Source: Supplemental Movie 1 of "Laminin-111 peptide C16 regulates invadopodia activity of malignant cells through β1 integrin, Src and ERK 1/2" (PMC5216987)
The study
The authors culture human tumour cell lines on fluorescent gelatin and test whether C16, a peptide from the laminin-111 γ1 chain, affects invadopodia (actin-rich protrusions that can digest matrix), and which receptors and signalling pathways may be involved.

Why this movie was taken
It compares live CAL27 cells (human tongue squamous cell carcinoma) given C16 (top row) or the scrambled control peptide C16SX (bottom row), each at 100 µg/ml. Cells were transfected with cortactin-GFP (green; cortactin is an invadopodia protein) and plated on Alexa 568-conjugated gelatin (red). Left panels are the overlay; right panels show the gelatin channel alone, where digested matrix would appear as dark areas. Confocal time-lapse, at least ten Z sections per time point, one time point every 15 min for at least 12 h. File frames need not match time points one to one. The printed clocks are too small to read reliably. Each panel has a scale bar; its length is not stated for the movie. White arrows are author annotations.

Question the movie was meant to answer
Do the cells and the gelatin beneath them change over time with each peptide, and if so, when and where?

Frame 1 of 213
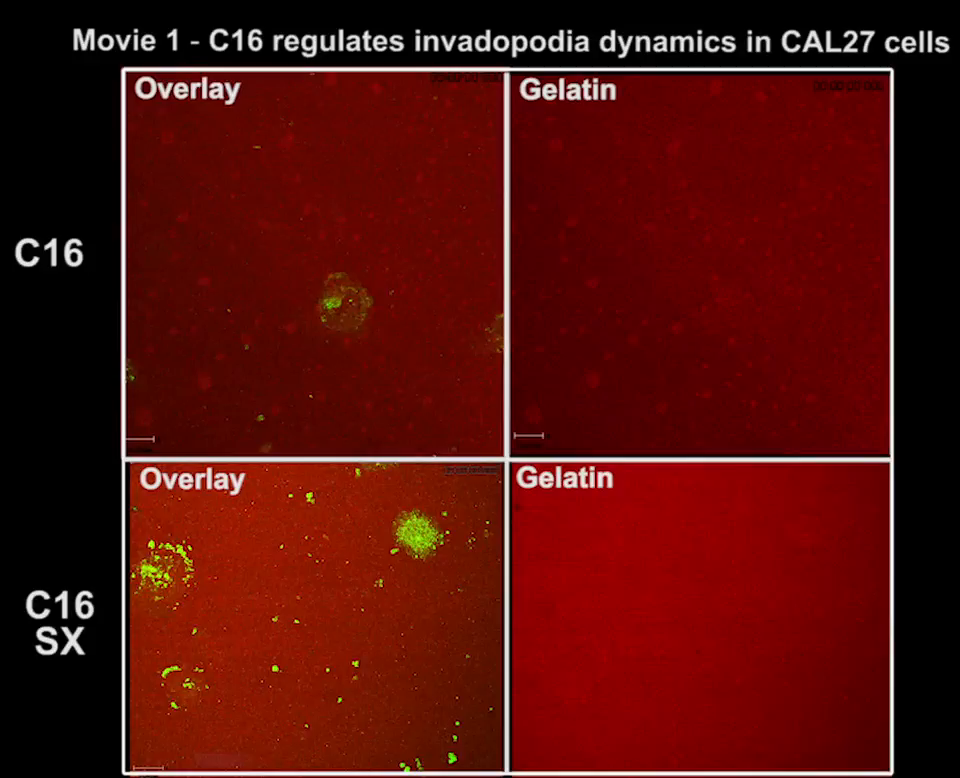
Invasive carcinoma cells breach matrix with invadopodia, actin-rich protrusions on the ventral surface. In other cells, cortactin stabilises Arp2/3-nucleated actin branches [PMC11102864], and in tumour cells it works both in the invadopodial actin core and on endosomes carrying the protease MT1-MMP, which cuts the matrix below [PMC4847008]. Cortactin also sits in lamellipodia, so a GFP cluster alone does not prove an invadopodium; lasting loss of fluorescent gelatin beneath it shows that matrix has been digested. The experiment asks whether a laminin γ1 fragment, probably sensed through integrins (αvβ3 and α5β1 are proposed C16 receptors in other systems [PMC6902286, PMC6651782]), changes this activity compared with the same residues in scrambled order.

The CAL27 cells are attached but have not visibly degraded their substrate: neither gelatin layer has a dark hole under a cell. The one whole C16-treated cell is compact and rounded, with weak cortactin-GFP along its margin and a single dense cluster off-centre, perhaps a perinuclear or ventral pool. Of the control cells, two carry coarse cortactin clusters, each with an inner group and a partial arc near the edge, and a third is filled with signal, so cortactin is already concentrated in places without digestion. Bright specks away from cells are probably debris. Expression and background differ between rows, so each cell is best compared with its own later state.

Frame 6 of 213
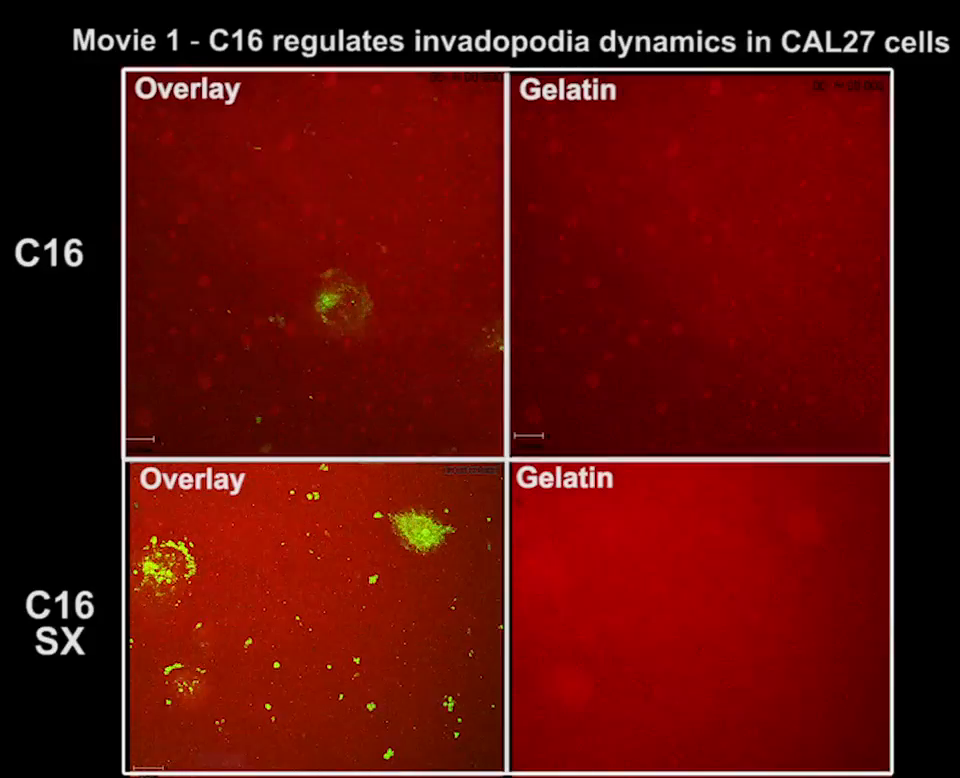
The control cell that was filled with cortactin-GFP is changing shape: its rounded outline becomes angular, with pointed extensions on opposite sides. This fits actin-driven protrusion and spreading, in which cortactin would stabilise branched actin at the edge, but the frames cannot separate lamellipodia from invadopodia. The larger clustered control cell keeps both its inner group of cortactin puncta and its marginal arc, the arc now more continuous. The C16-treated cell stays compact, while its cluster becomes broader and sits closer to one edge, so its cortactin pool has probably shifted with the cell's internal organisation.

No cell has visibly digested its gelatin. Both layers look brighter and hazier, which suggests a focus change. In the control, soft bright patches coincide with two of the cells, the opposite of digestion; out-of-focus light, GFP bleed-through or gelatin taken up by the cells could explain them. Cortactin and cell shape are therefore changing before any detectable matrix loss, with no clear peptide difference yet.

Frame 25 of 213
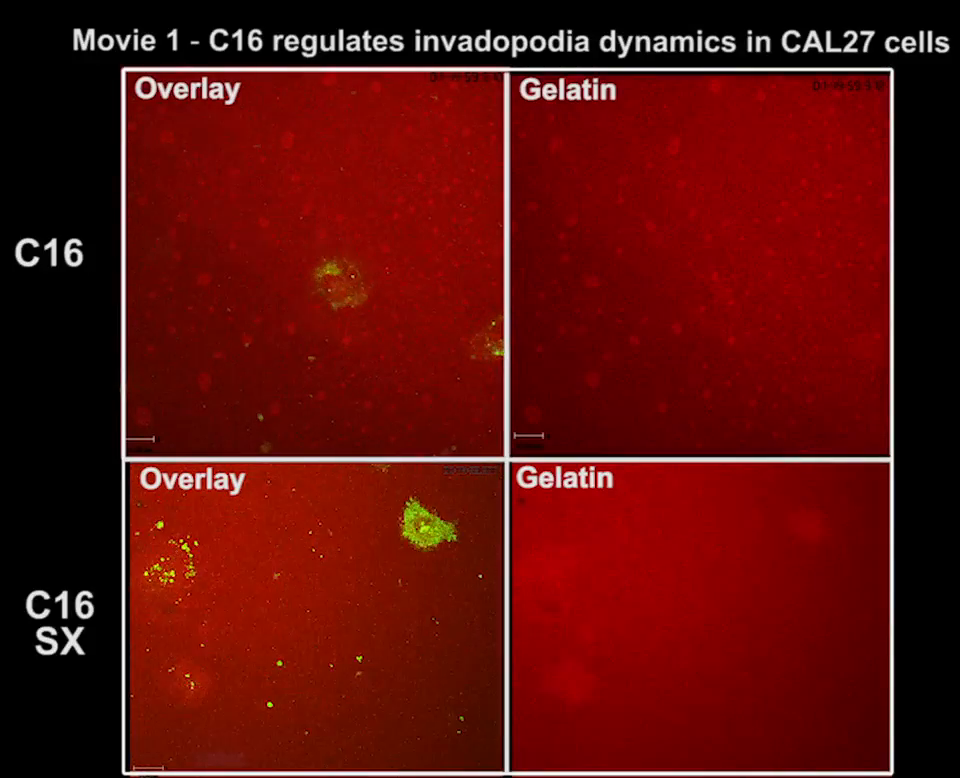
The C16-treated cell is migrating: over this interval it moves about a third of its own diameter off the gelatin it first covered. Its dense cortactin cluster fades into a smaller marginal patch and scattered puncta, so that pool was not a stable structure; the remaining patch lies on the side facing the direction of travel, which would fit actin assembly at the front. A neighbour extends further into view.

The control cell filled with cortactin-GFP keeps remodelling its edge: its opposed points give way to a drawn-out tip on one side, and then to a broad, angular shape with a dimmer centre. This suggests protrusions that extend and retract as the cell spreads, the centre probably being the nucleus, which excludes cortactin. The larger clustered control cell's marginal arc breaks into separate puncta, and the smaller one loses most of its edge signal. Cortactin may be disassembling there, but specks away from cells fade too, so a focal shift probably contributes.

Neither gelatin layer shows clear digestion. A faint dark fleck near the larger clustered control cell would need to deepen and persist to count. Bright patches still coincide with control cells, favouring cell-associated signal over matrix change.

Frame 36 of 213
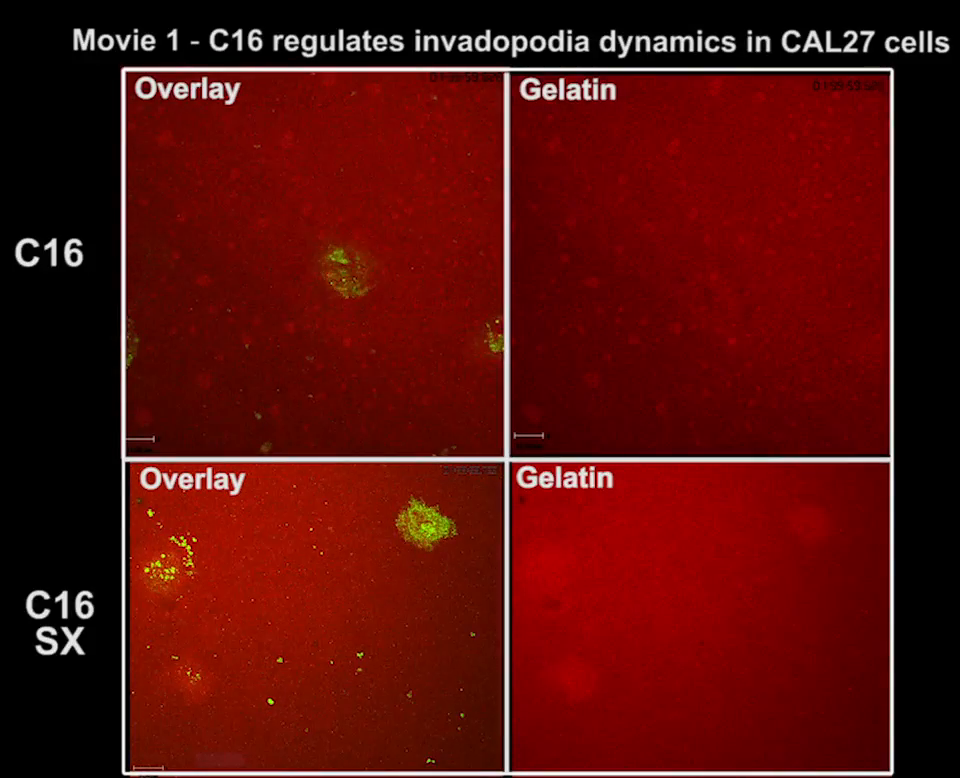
The C16-treated cell keeps migrating, by about a quarter of its diameter, and the first faint trace of matrix loss appears beneath it. At the end of the interval, about 2 h into the recording, small dark flecks become just detectable in the gelatin under its lower, rear half. They are too faint to call digestion unless they persist. Cortactin stays enriched near the leading margin with puncta inside, so the flecks do not lie under the largest pool. Another labelled cell enters at the field's edge.

The C16 gelatin dims abruptly across the field and then partly recovers, which indicates focus or illumination rather than proteolysis; the flecks are local and appear after the recovery.

The control cell filled with cortactin-GFP loses its drawn-out tip and becomes more rounded with a finely ragged margin, so that protrusion was temporary, probably withdrawn as actin turned over at the edge. A cortactin-poor oval, probably the nucleus, remains beside a bright cluster. The larger clustered cell keeps its inner group and arc of puncta in the same arrangement as the weaker signal between them fades, which argues against active vesicle traffic. The control's dark fleck persists, but it lies just outside the cell rather than beneath cortactin, so it is not convincing digestion.

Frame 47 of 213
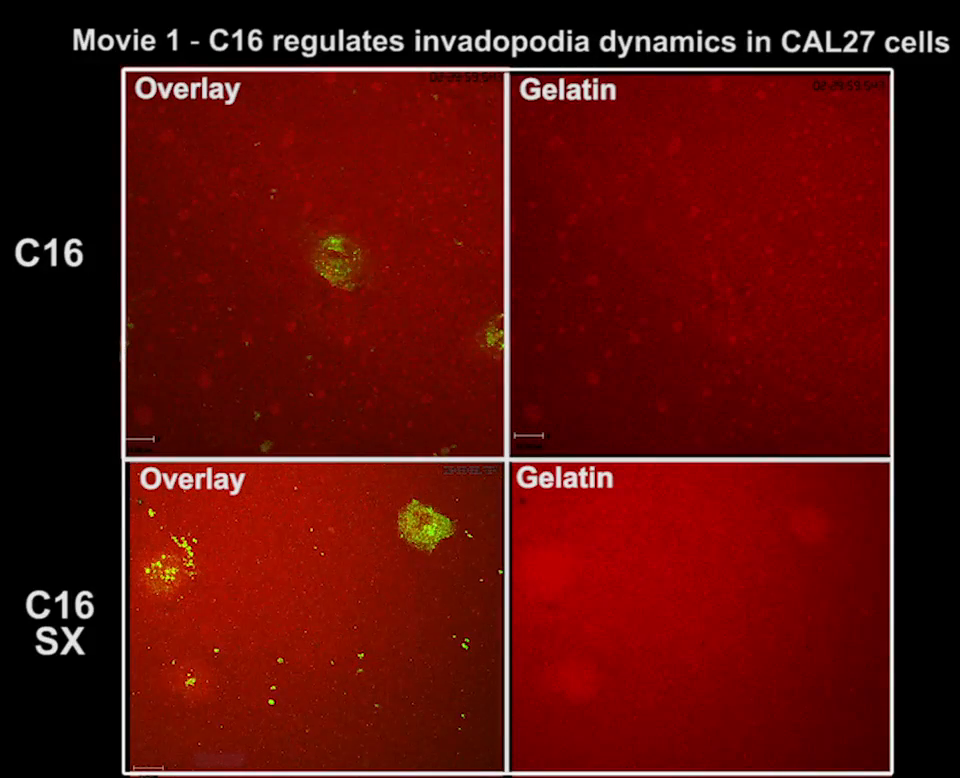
The C16-treated cell moves a further fifth of its diameter while the faint dark flecks in the gelatin stay where they were, now nearer its rear margin. Their fixed position while the cell moves over them is what early matrix loss would look like, though they are still weak. The cell reorganises cortactin at the same time: uneven patches and a short trailing extension give way to a more compact oval with puncta through the body and a fuller rim around a small dark gap. This probably reflects actin turnover in a cell settling its edge, though cell height could also alter the pattern. One neighbour comes further into view while another nearly leaves, which supports motility.

In the control, the cortactin-filled cell becomes wedge-shaped; its bright cluster briefly opens into a small ring and closes again, beside the cortactin-poor oval that is probably the nucleus. The larger clustered cell keeps its two groups of puncta, so these are more persistent than the filled cell's outline. The smaller cell gathers cortactin into a brighter central cluster.

The control gelatin shows no convincing digestion. Its small fleck neither deepens nor spreads, which weakens it as proteolysis.

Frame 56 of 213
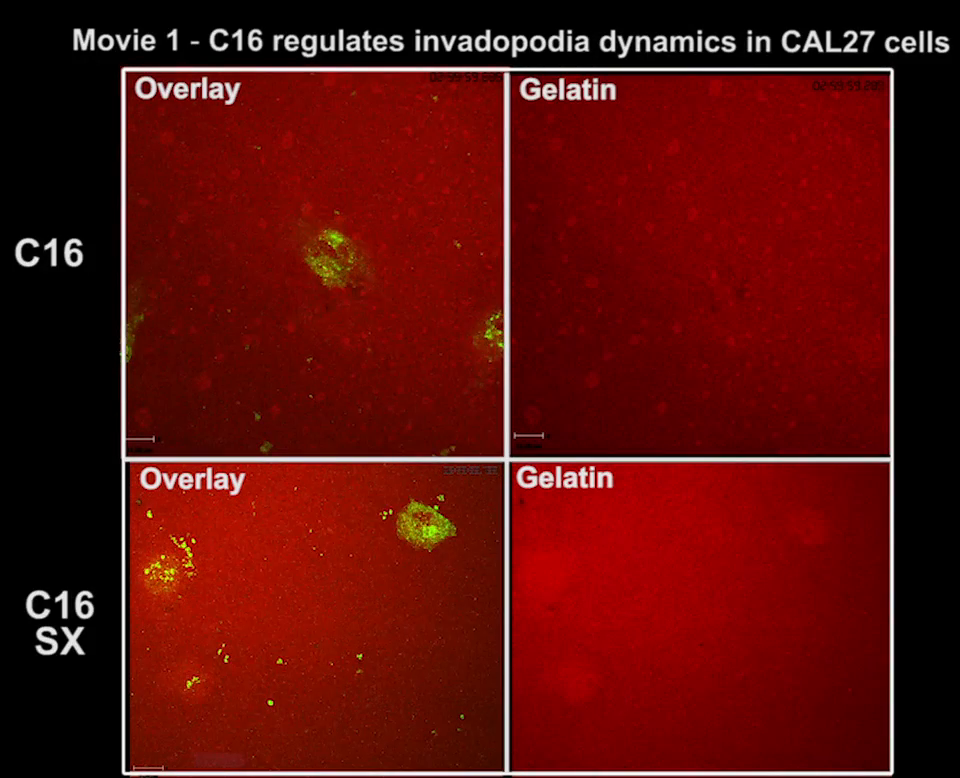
The C16-treated cell is probably digesting its matrix. The small dark flecks in the gelatin near its lower margin, barely visible before, become distinct partway through the interval and stay in place even as the whole layer dims and brightens. The cell has by now moved most of its own diameter from where it began, and the clearest fleck lies at its rear edge, over ground the cell body recently covered. This fits pericellular proteolysis, perhaps by invadopodial MT1-MMP, though pulling or tearing of the gelatin by the moving cell remains possible. Cortactin is brightest at the opposite end, around a widening central gap, so the frames do not pair an individual cluster with a fleck. A neighbour also re-enters the field.

The control cells remodel without comparable loss: the filled cell concentrates cortactin on one side, with puncta appearing beyond its other edge, and the small cell's cluster elongates. One C16-treated cell cannot yet establish a peptide effect.

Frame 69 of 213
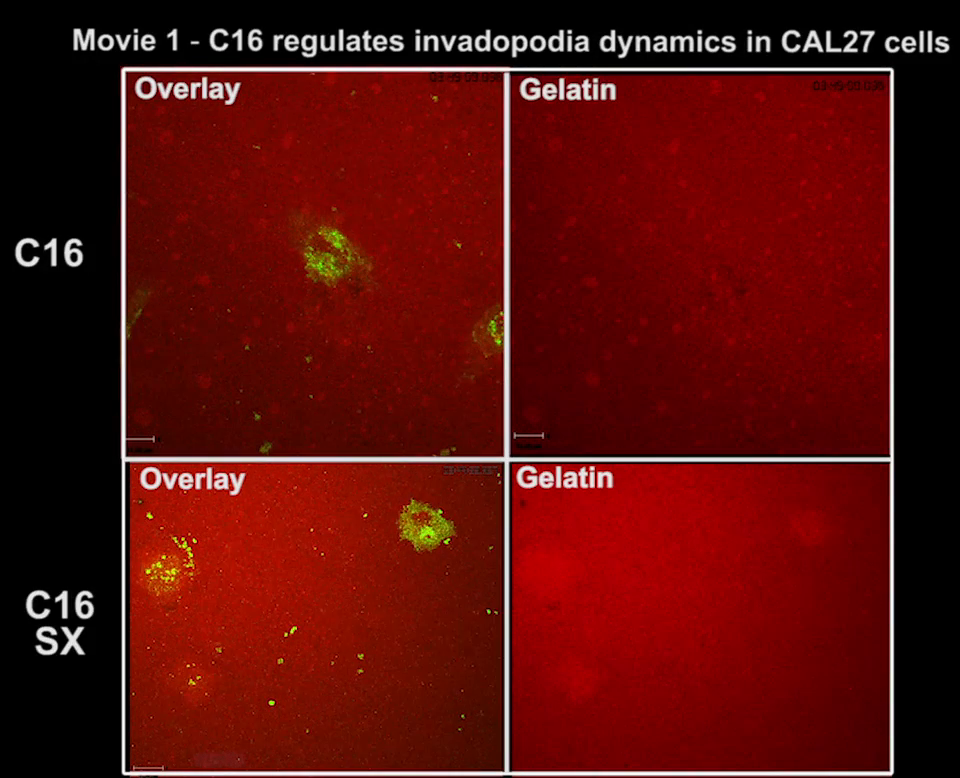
The C16-treated cell has made a lasting change in its matrix. The dark flecks in the gelatin hold their position throughout and now form a loose, patchy group, somewhat larger than before. This persistence strengthens the case for local proteolysis, though the flecks are faint and mechanical tearing is still possible. Faint cortactin-GFP extends beyond the cell's bright body over this area, so a thin part of the cell probably still covers the flecks at its rear. The bright cortactin pool surrounds the central gap rather than matching the flecks, so no individual cluster can be called a degrading invadopodium.

In the control, the filled cell becomes more ragged; its cortactin-poor oval, probably the nucleus, stays clear beside its bright cluster, while nearby outlying puncta disappear, as drifting debris would. The small cell's cluster breaks down to a few weak puncta, but the larger cell keeps its coarse groups. Cortactin is thus being redistributed without comparable gelatin loss.

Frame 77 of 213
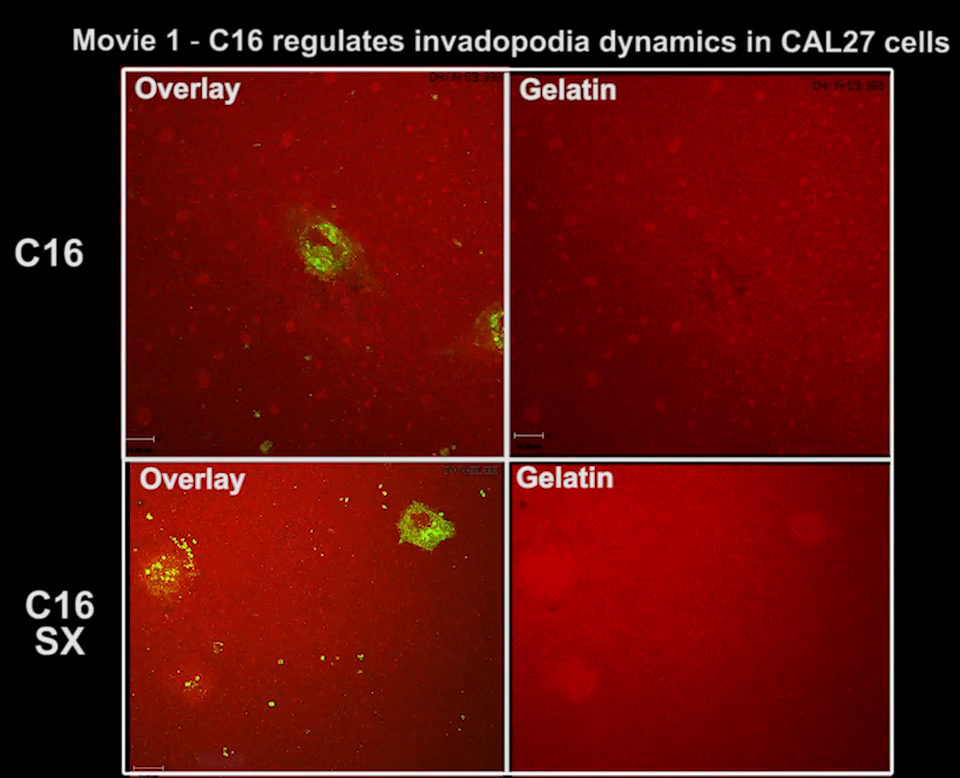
The C16-treated cell is still enlarging or deepening its mark in the matrix. The flecks in the gelatin at its lower margin stay in place and become a little more distinct, some now drawn out as short streaks, while the surrounding layer hardly changes. This favours continued local digestion, although streaks could also form if the cell pulls on and tears the gelatin. Cortactin condenses into thicker bands around an elongated central gap as the bright cell body edges away from the flecks. The main cortactin pool and the matrix loss therefore remain separate; weak cortactin in the thin margin is a more likely local source. One neighbour leaves the field, and another shows a faint extension, probably a thin lamella.

The control's filled cell becomes more angular with small points, and its bright cortactin patch spreads out, while the larger cell keeps its puncta in an unchanged arrangement. Soft bright patches still mark the cells in the gelatin channel. The small dark fleck beside the larger cell persists in place without growing, unlike the C16 flecks, so it is more likely an old pit or flaw in the gelatin than ongoing digestion.

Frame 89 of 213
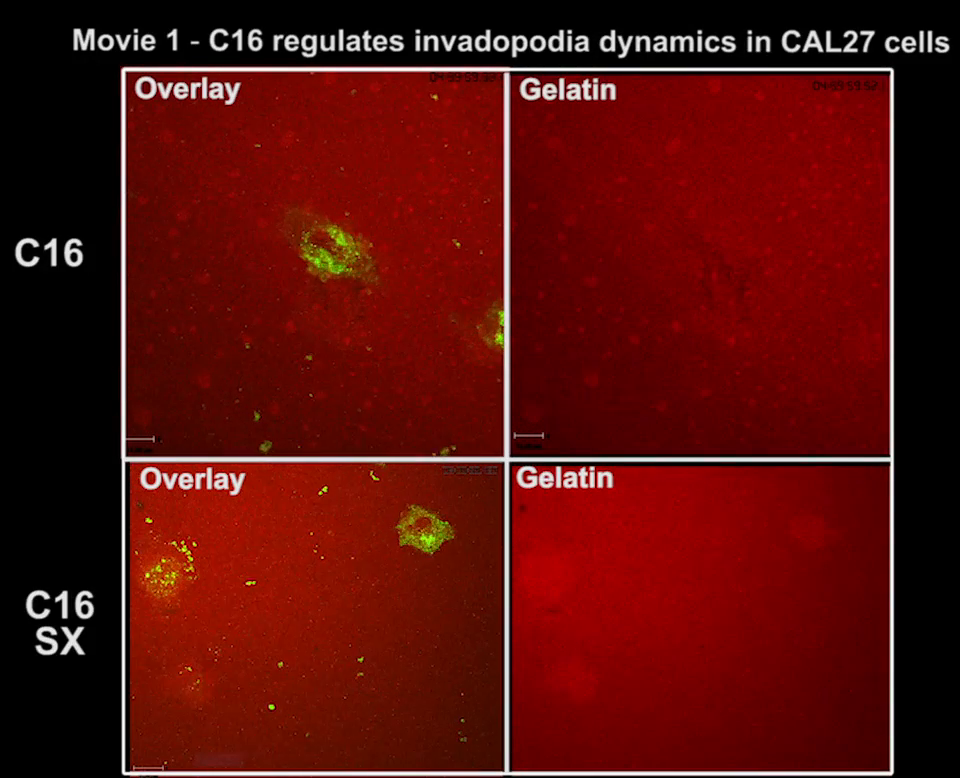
The C16-treated cell is extending its matrix damage along its own edge. The gelatin flecks persist, and over the interval an oblique dark line grows from them along the lower flank of the bright cell body, reaching partly under its margin. The cell body and a faint lamella at its upper end lie along roughly the same axis. My earlier separation of matrix loss from the main cortactin pool is therefore less firm, since the newest loss borders that pool. Digestion by invadopodia near this margin is plausible, but a line parallel to the cell's axis could also be gelatin torn or creased by traction. Cortactin meanwhile spreads into a broader, more granular ring around a smaller central gap.

In the control, the filled cell distributes its cortactin more evenly around a rounder gap, the larger cell keeps its puncta, and the small one stays weak. None leaves a comparable mark, so the two rows now differ, although mainly through one C16-treated cell.

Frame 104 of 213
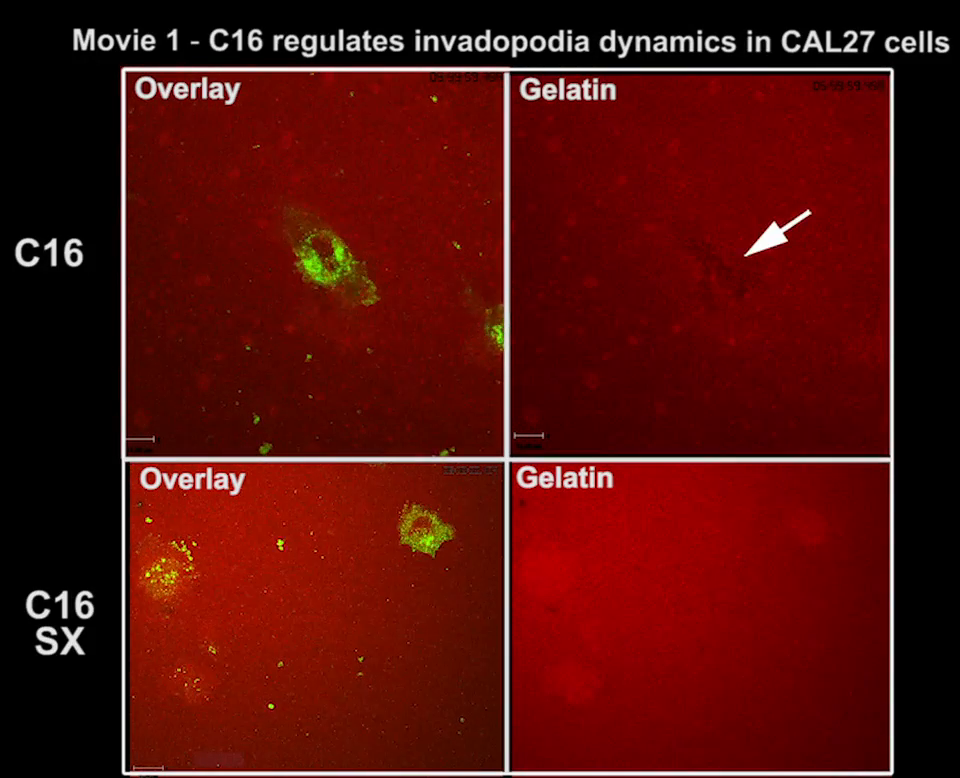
The C16-treated cell keeps removing or displacing gelatin, now more clearly beneath itself. The dark line and flecks merge into a broader, darker oblique band that stays in place while the layer brightens and dims, and the authors' arrow marks this band. The cell lengthens along the same axis, extending a cortactin-edged lobe at its lower end opposite the faint upper lamella, and the band runs under the lower body and this lobe. That overlap favours local ventral proteolysis, probably by invadopodia. Even so, cortactin forms bright clumps around a rounder central gap, perhaps the nucleus, and no single punctum matches a dark spot. Traction along the cell's long axis could also be widening the defect.

The filled control cell gathers its margin into a blunt point on one side, and its neighbours keep or rearrange their puncta. All three still show bright patches in the gelatin channel, with no comparable band, so cortactin-driven remodelling alone does not account for matrix loss.

